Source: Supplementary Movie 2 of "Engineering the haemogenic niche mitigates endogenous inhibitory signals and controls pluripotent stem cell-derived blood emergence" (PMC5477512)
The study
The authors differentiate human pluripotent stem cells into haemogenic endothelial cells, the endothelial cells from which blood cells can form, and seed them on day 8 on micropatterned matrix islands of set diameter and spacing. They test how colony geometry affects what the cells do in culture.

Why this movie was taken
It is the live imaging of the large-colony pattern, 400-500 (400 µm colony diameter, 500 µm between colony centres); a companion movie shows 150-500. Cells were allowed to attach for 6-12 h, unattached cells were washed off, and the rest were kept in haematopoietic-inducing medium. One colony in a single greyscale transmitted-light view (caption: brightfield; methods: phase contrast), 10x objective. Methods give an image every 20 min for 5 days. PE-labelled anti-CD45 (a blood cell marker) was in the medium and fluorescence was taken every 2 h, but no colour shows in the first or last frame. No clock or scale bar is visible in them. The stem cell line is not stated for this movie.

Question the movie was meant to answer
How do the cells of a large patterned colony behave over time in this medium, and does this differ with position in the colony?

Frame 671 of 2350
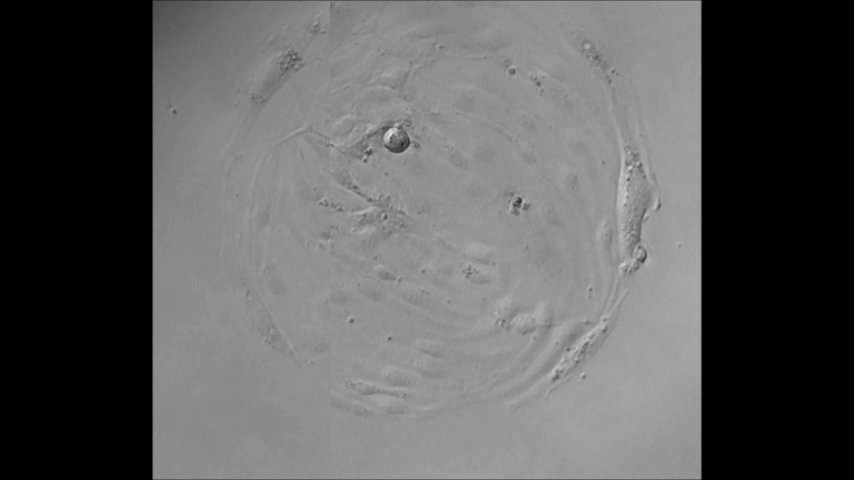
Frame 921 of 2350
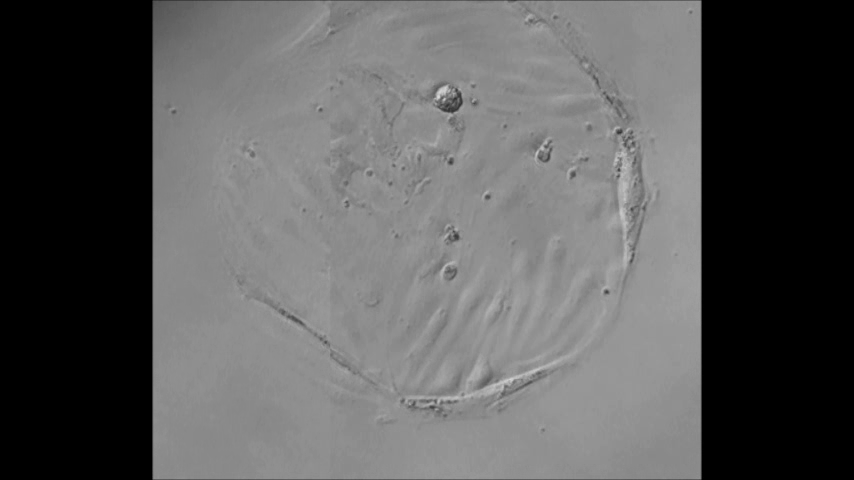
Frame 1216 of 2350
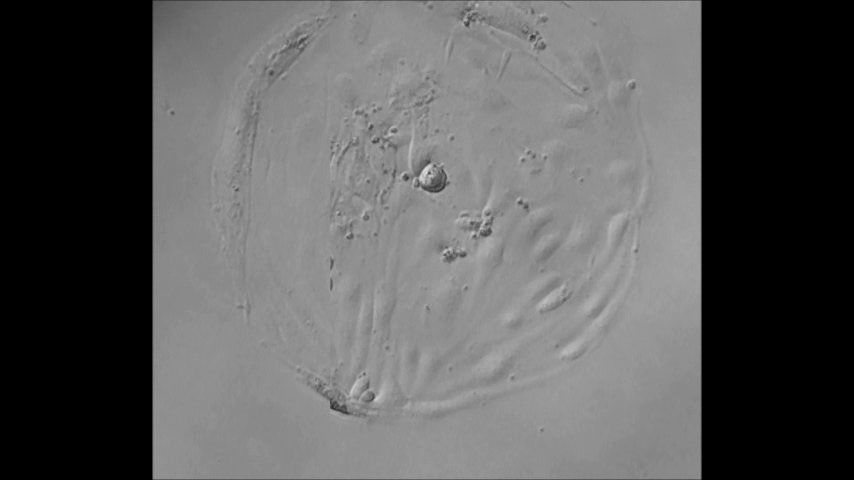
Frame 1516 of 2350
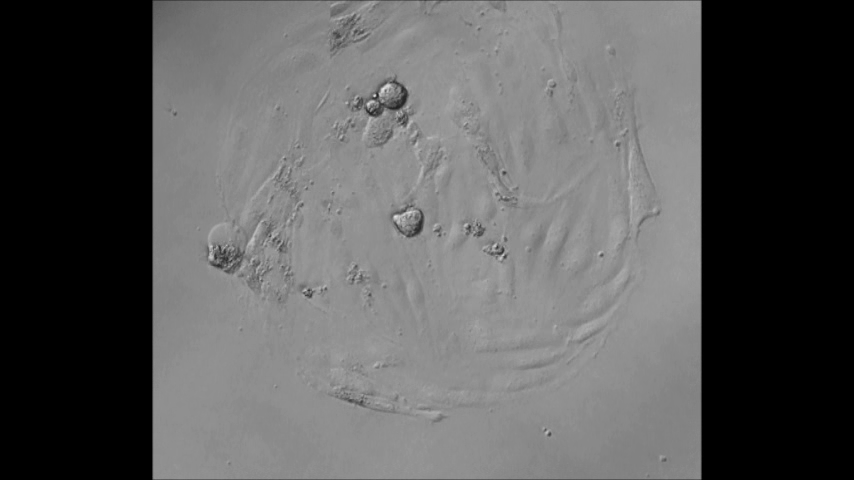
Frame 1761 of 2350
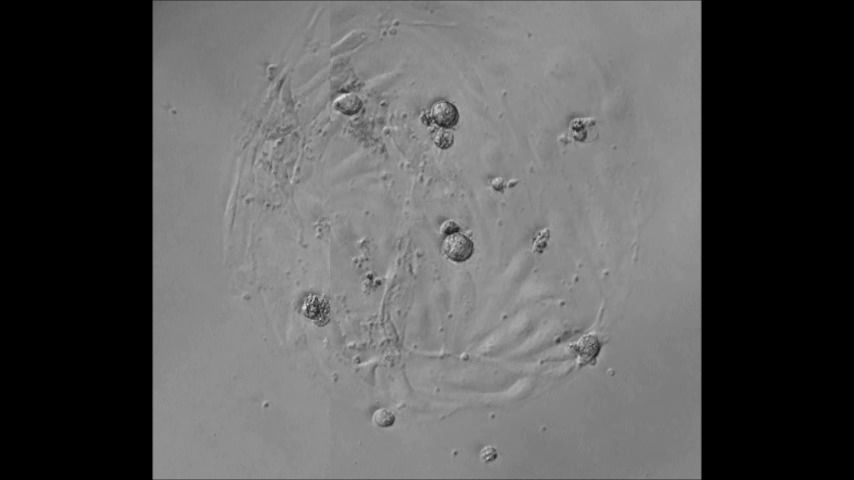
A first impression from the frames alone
A taut rim strand straightens the border while ridges stand perpendicular to it, possibly compression folds. Frames 872-939, 1073 and 1341 show a thin granular strand flattening part of the curved border with closely spaced parallel ridges running inward from it. By 1516-1542 the strand is gone, the border is round and the ridges follow the rim. The notes read this as tension steering spindle alignment. An alternative is mechanical: a cell shortening along the rim compresses the attached sheet in that direction, which would gather it into ridges at right angles. The geometry fits both, and the ridges' fairly even spacing makes folding worth testing. It would mean a single rim cell can set tissue texture across a sector.

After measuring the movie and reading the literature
Ridges look like elongated cells, not edge-driven folds
In one round colony of blood-forming endothelial cells, most ridges pointing at a stretched edge cell look like single elongated cells, and they point that way both with and without an edge cell beside them, so the movie does not support the edge cell folding the sheet.

What could not be tested comes first: nothing in this movie labels nuclei, membrane or actin, and no rim cell was cut, so neither folding nor tension is measured. What follows concerns the lower sector of one colony.

The first reader's pieces are real. Granular, spread cells crawl along the lower rim and ridges often end on them. At 1373-1389 the sheet's lower border is clearly flatter than the colony circle, radius 350-408 px against 220, although in four other strand frames the fit found no such flattening. Part of the line is the inner face of the rim cell, which spreads out towards the circle.

The ridges look like cells. By eye, about 17 of 19 broad ridges in two frames carry one oval bulge, and three ridge cells round up and become two bodies while neighbours stay put. Roughly four thin lines without a bulge remain unexplained. Calling the bulges nuclei and the round-ups mitoses is inference.

The link to the strand is weak. Relief contrast predicts mean ridge direction between sectors (r = 0.94), so I used only the bottom sector, where both directions are equally visible. Radial order appeared in 2 of 9 strand episodes and in 2 of 5 strand-free ones; one of nine onsets turned the sector towards radial and four turned it the other way. Cited frame 1073 lies in a period of strong strand signal and non-radial ridges. Over the movie the correlation is not reliable (r = -0.21, p = 0.39), and within the reader's window it has the opposite sign (r = +0.42, p = 0.015).

Several results go the other way. The 789 onset does fit coupling. At the strictest threshold radial order is commoner with the strand (3 of 6 against 2 of 9). Both strand-free radial gaps come only hours after a strand, and two of nine sectors show negative correlations. A rim cell that turns its neighbours, which then keep that direction for hours, therefore remains possible (12%). Folding is less likely (5%).

The small-colony companion does not repeat the link: cells lie parallel beside flattening rim cells (+0.54) and are more perpendicular later (-0.13), though not in every period without a rim cell.

The parts of the paper and supplements I could see count blood budding and do not discuss alignment or folds; most of Fig. 3 would not display. The nearest paper opened, PMC8478414, shows fibroblasts on discs adopting either boundary direction. What is left as new is a transient, reversible local switch in one haemogenic-endothelium colony, which is of modest interest.

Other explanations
1. Compression folds (about 5%). For: ridges meet the strand at 1341-1373; roughly 4 thin bulge-less lines at 1285. Against: bulges in about 17 of 19 broad ridges, 3 divisions of single ridges, uneven spacing similar with and without strand, radial ridges in 2 strand-free episodes.
2. Rim cell orients neighbouring spindle cells, with hours of memory (about 30%). For: the 789 onset; radial order in both strand-free gaps that follow a strand inside the window. Against: 1 of 9 onsets turn radial and 4 of 9 turn the other way; 1593-1629 follows a high-E episode but runs along the rim (+0.46); 1049-1117 has the wrong sign; companion differs.
3. Contractility-driven radial alignment of the whole boundary, as in REF fibroblasts (about 15%, overlaps with the best explanation). Against: here local and transient.
4. Relief contrast: real between sectors (r = 0.94); it cannot explain sign changes over time in the bottom sector.

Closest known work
Nearest opened: PMC8478414 (passages). REF fibroblasts on 344-um discs change from circumferential (24 h) to radial (48 h) at the boundary, requiring contractility and cell-cell adhesion; 3T3 stay circumferential. Same: elongated cells on a disc, either boundary direction. Differs: whole-boundary and equilibrium; no crawling rim cell. Left as new: only that direction in one sector of one haemogenic-endothelium colony switches both ways over hours.
Not opened, search text only: PMC8767198 (spindle-cell alignment and defects in confined geometries); PMC4776176 (endothelial leader cells with peripheral actin cables); PMC12527913 (edge curvature and migration mode in epithelial gaps). One search on monolayer buckling returned no rim-cell folding case.

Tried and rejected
All-sector orientation comparison: rejected because relief contrast sets the sector means. Granularity correlation in nine sectors: 120 deg clearly negative (p < 0.001) and 210 deg weakly (p = 0.04), which favour strand-radial coupling; both lie near or in strongly biased sectors and are two of nine tests, so they are reported as against my reading but not decisive. Border trace: flattening only at 1373 and 1389. Ridge spacing as fold wavelength: uneven, no clear strand effect. Episode counts depend on threshold and the proxy includes rounded clumps. Bulge counts are by eye, one reader, two frames.

